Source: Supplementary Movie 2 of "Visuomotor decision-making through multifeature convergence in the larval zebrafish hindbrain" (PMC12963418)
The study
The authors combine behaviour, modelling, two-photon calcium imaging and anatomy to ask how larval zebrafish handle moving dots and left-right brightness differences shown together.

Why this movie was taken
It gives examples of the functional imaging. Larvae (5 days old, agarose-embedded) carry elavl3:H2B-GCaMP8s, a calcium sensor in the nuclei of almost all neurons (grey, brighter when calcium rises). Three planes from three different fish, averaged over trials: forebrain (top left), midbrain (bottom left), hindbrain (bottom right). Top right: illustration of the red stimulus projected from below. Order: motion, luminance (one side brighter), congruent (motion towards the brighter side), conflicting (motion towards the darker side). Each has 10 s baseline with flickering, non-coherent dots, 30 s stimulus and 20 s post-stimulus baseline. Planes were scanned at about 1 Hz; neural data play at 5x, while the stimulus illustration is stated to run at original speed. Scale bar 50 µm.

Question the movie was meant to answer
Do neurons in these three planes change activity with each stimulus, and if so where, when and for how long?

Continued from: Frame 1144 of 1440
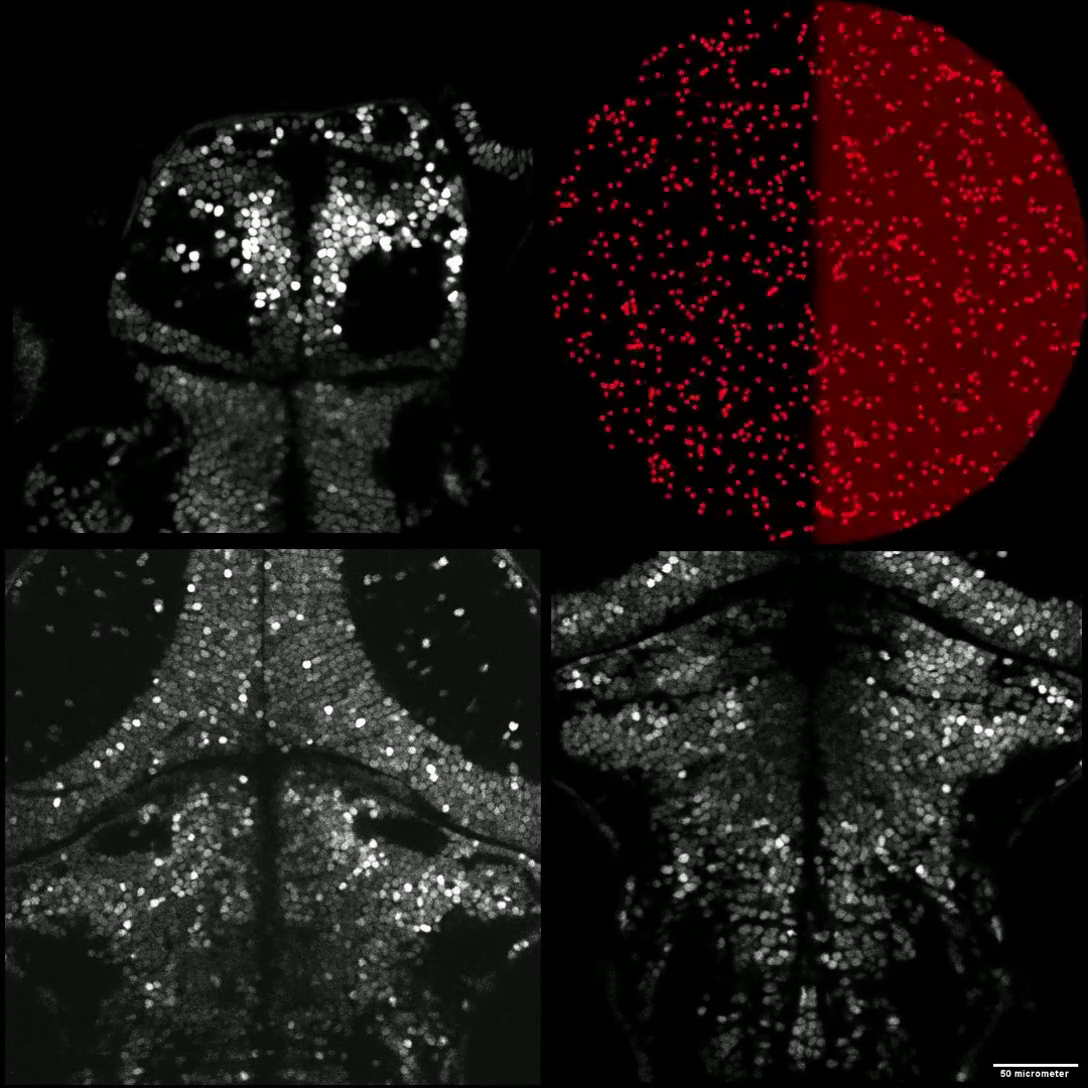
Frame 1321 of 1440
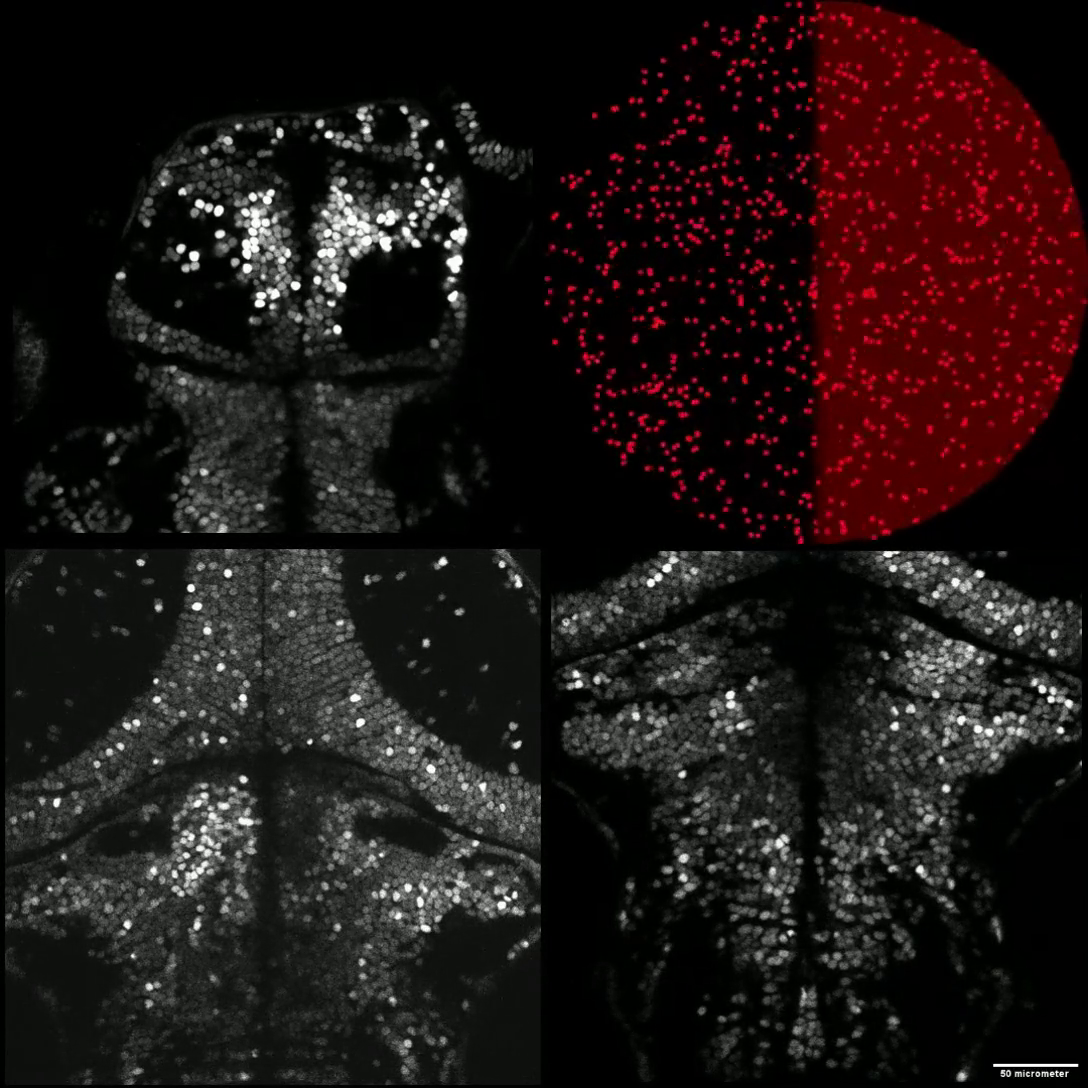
The anterior hindbrain resolves the conflict in favour of motion: its medial cells follow the dot drift, which now runs towards the dark half, not the brighter side. In the midbrain plane, the medial group on the dark side reaches half its rise in about 5 s and climbs to a plateau held to stimulus end. The same group rose in the congruent block although the bright side has since swapped, so motion direction is the shared factor. Its plateau lies a little below motion alone and above congruent, so opposing light does not suppress it much, although unequal baselines limit the comparison. The build-up again fits integration with opponent inhibition, though turns in the motion direction could contribute. Medial nuclei opposite dim within 5 s, but those beside the neuropil hold up for about 10 s before falling far below baseline; the brightening on their side may delay their suppression.

Light still reaches the crossed tectum. Caudal tectal nuclei on the dark side brighten to a peak at about 5 s, more than twice the rise on the other side, then fade over 15 to 20 s. The stronger side has swapped with the bright half, which supports the crossed-light prediction. In the hindbrain plane both tecta respond about equally.

Lateral hindbrain nuclei rise on both sides, peak at about 6 s, sink below their starting level, and recover slightly just before the end, so they neither hold the bright side nor track motion. A small rostral medullary rise in the hindbrain plane also fades, and telencephalic nuclei are unchanged.

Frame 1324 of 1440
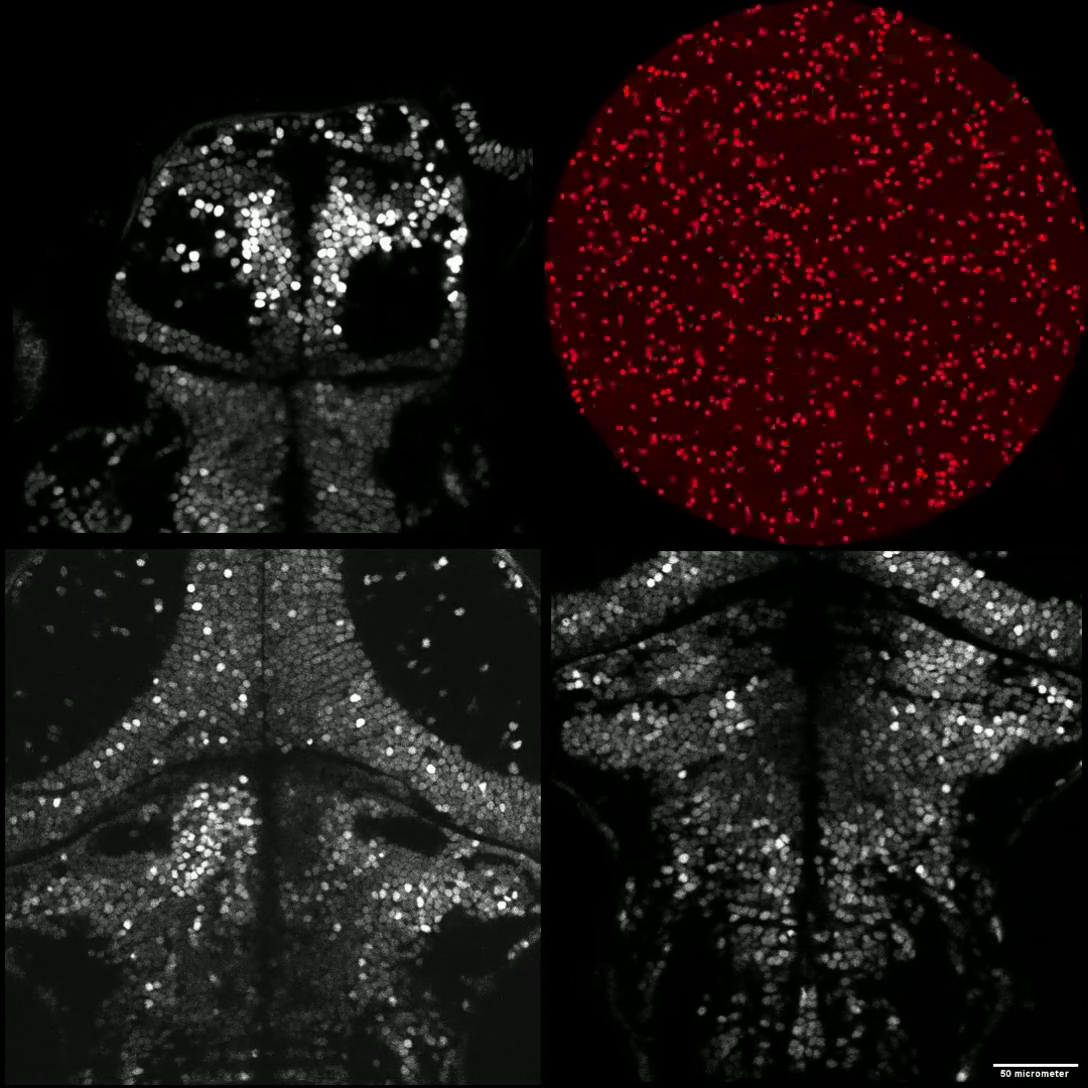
The conflicting cue has just ended, but the anterior hindbrain still holds its motion-aligned state. The arena is evenly lit again, so the eye facing the formerly dark half should see mainly brightening and the other dimming, and by the stated design the dots have lost their coherent drift. In the midbrain plane, the medial group on the formerly dark side stays as bright as at stimulus end and its partner stays dim. The lateral nuclei, and those beside the opposite neuropil, keep the slight recovery that began in the last seconds of the cue. Tectal, cerebellar-region, medullary and telencephalic nuclei also look unchanged.

About half a second, less than one scan, cannot separate persistent firing from slow nuclear calcium clearance. If motion alone set the medial state, that group should dim over about 5 to 15 s while its partner recovers. The nuclei beside the opposite neuropil offer a second test: stopping at their pre-cue level, as after the congruent cue, would be recovery, whereas exceeding it would repeat the overshoot after motion alone. If the tectum signals the light swap, it should brighten within a few seconds.

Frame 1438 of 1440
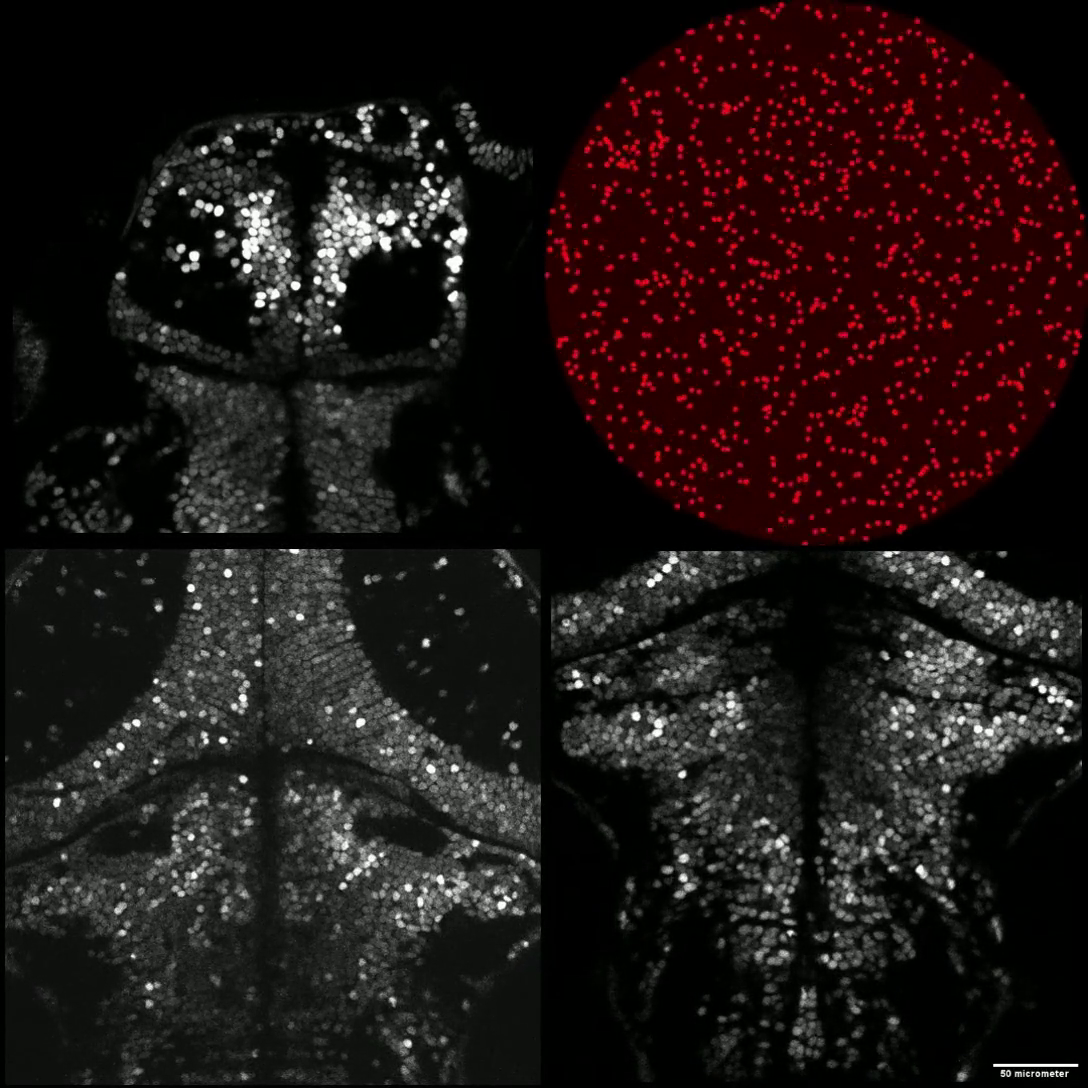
The anterior hindbrain gives up its motion-aligned state after the conflicting cue, as it did after motion alone and after the congruent cue. In the midbrain plane, the active medial group is half-way down about 7 s after offset by the stated timing and back at baseline by 15 s. Opposite medial nuclei recover to their pre-cue level. Those beside the neuropil, already climbing just before offset, stand out at roughly 7 to 10 s, slightly exceeding it at most, then ease. The plane therefore returns to the imbalance it started with rather than to a clear reversed state. Release from mutual inhibition still fits the recovery, with motion after-effects or opposite movements possible.

The tectum answers the return to even light. Tectal nuclei on both sides of the hindbrain plane brighten within 2 to 4 s and then fade, and in the midbrain plane the caudal tectum that responded to the cue rises again. Diencephalic nuclei rise too. Since offset responses follow each brightness cue, whichever half was bright, cells sensitive to light change probably drive them.

Lateral hindbrain nuclei brighten on both sides to about 9 s, then fall, so they do not follow light on their own side. In the hindbrain plane, medullary and lateral rostral nuclei show a further bilateral rise about 9 to 12 s after offset, long after the light swap and probably movement-linked. Telencephalic nuclei show no clear response, as throughout, although weak or sparse responses could escape notice.

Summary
In larval zebrafish, retinal signals reach the pretectum and tectum, and the anterior hindbrain is known from other work to accumulate motion evidence for turning (PMC12991127). In block times from the stated schedule, motion (10 to 40 s) drives one medial anterior hindbrain group beside the midline: it reaches half its rise in about 5 s, peaks at nearly half above baseline and stays high, while opposite nuclei dim. After offset it fades over 5 to 15 s, most suppressed nuclei recover, and a small cluster beside the opposite neuropil overshoots. The dots drift the same way in all three motion-containing blocks, and the same medial group rises each time although the bright side swaps, so it follows motion. Luminance instead drives the caudal tectum opposite the bright half, peaking at about 5 s and partly sustained, plus a broad, mostly brief bilateral hindbrain rise. The stronger tectal side swaps with the bright half. Mutual inhibition would explain the opposing medial changes, but turns, gaze shifts, motion after-effects and slow nuclear calcium could contribute. Telencephalic nuclei barely change.

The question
Yes for the midbrain plane, partly for the others. Medial anterior hindbrain nuclei there rise for most of each motion-containing stimulus (frames 61 to 240, 781 to 960 and 1141 to 1320) and return to baseline within about 15 s. Caudal tectum responds to luminance throughout (421 to 600), and for roughly 15 to 20 s in the congruent and conflicting blocks. In the hindbrain plane, tectal nuclei respond at brightness onset and again, on both sides, 2 to 4 s after offset (about frames 613, 973 and 1345). Cerebellar-region and medullary nuclei there rise clearly with luminance but not with the congruent cue. In the forebrain plane, telencephalon shows no clear response and diencephalic nuclei only modest rises at light offset. Lateral hindbrain nuclei fluctuate on both sides without holding to any cue. One plane per fish, an unknown number of averaged trials, unmonitored movement and unequal baselines leave weak responses and cue summation unresolved.

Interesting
First, agreeing light does not boost the medial motion cells: their plateau is highest with motion alone, slightly lower in conflict and about a fifth lower in the congruent block. Summation may occur in cells outside this plane, or brightness may act through a separate pathway. Confidence in the order is moderate, because baselines differ. Randomised interleaved trials with both mirror images, fitted cell by cell, would test it.

Second, opposite-side nuclei behave as two populations after motion. Most are suppressed and merely recover, while about a quarter, beside the neuropil, overshoot after motion alone but barely or not after the combined cues. Rebound from inhibition, a motion after-effect or a gaze shift (gaze-tuned rostral hindbrain cells alternate sides, PMC5608914) could explain this. I am fairly confident of the split, less so of its cause. Silencing one side optogenetically while tracking eyes and tail would separate these.

Third, the luminance block's broad hindbrain surge is absent in the congruent block, although the same side is bright. Bilateral surges also appear late in motion and after conflict, far from any cue change, so they probably follow movement or state. Confidence is moderate; simultaneous tail and eye recording, with single trials shown, would decide. Tectal responses, by contrast, recur at both onset and offset of light differences, as expected of cells signalling light change.

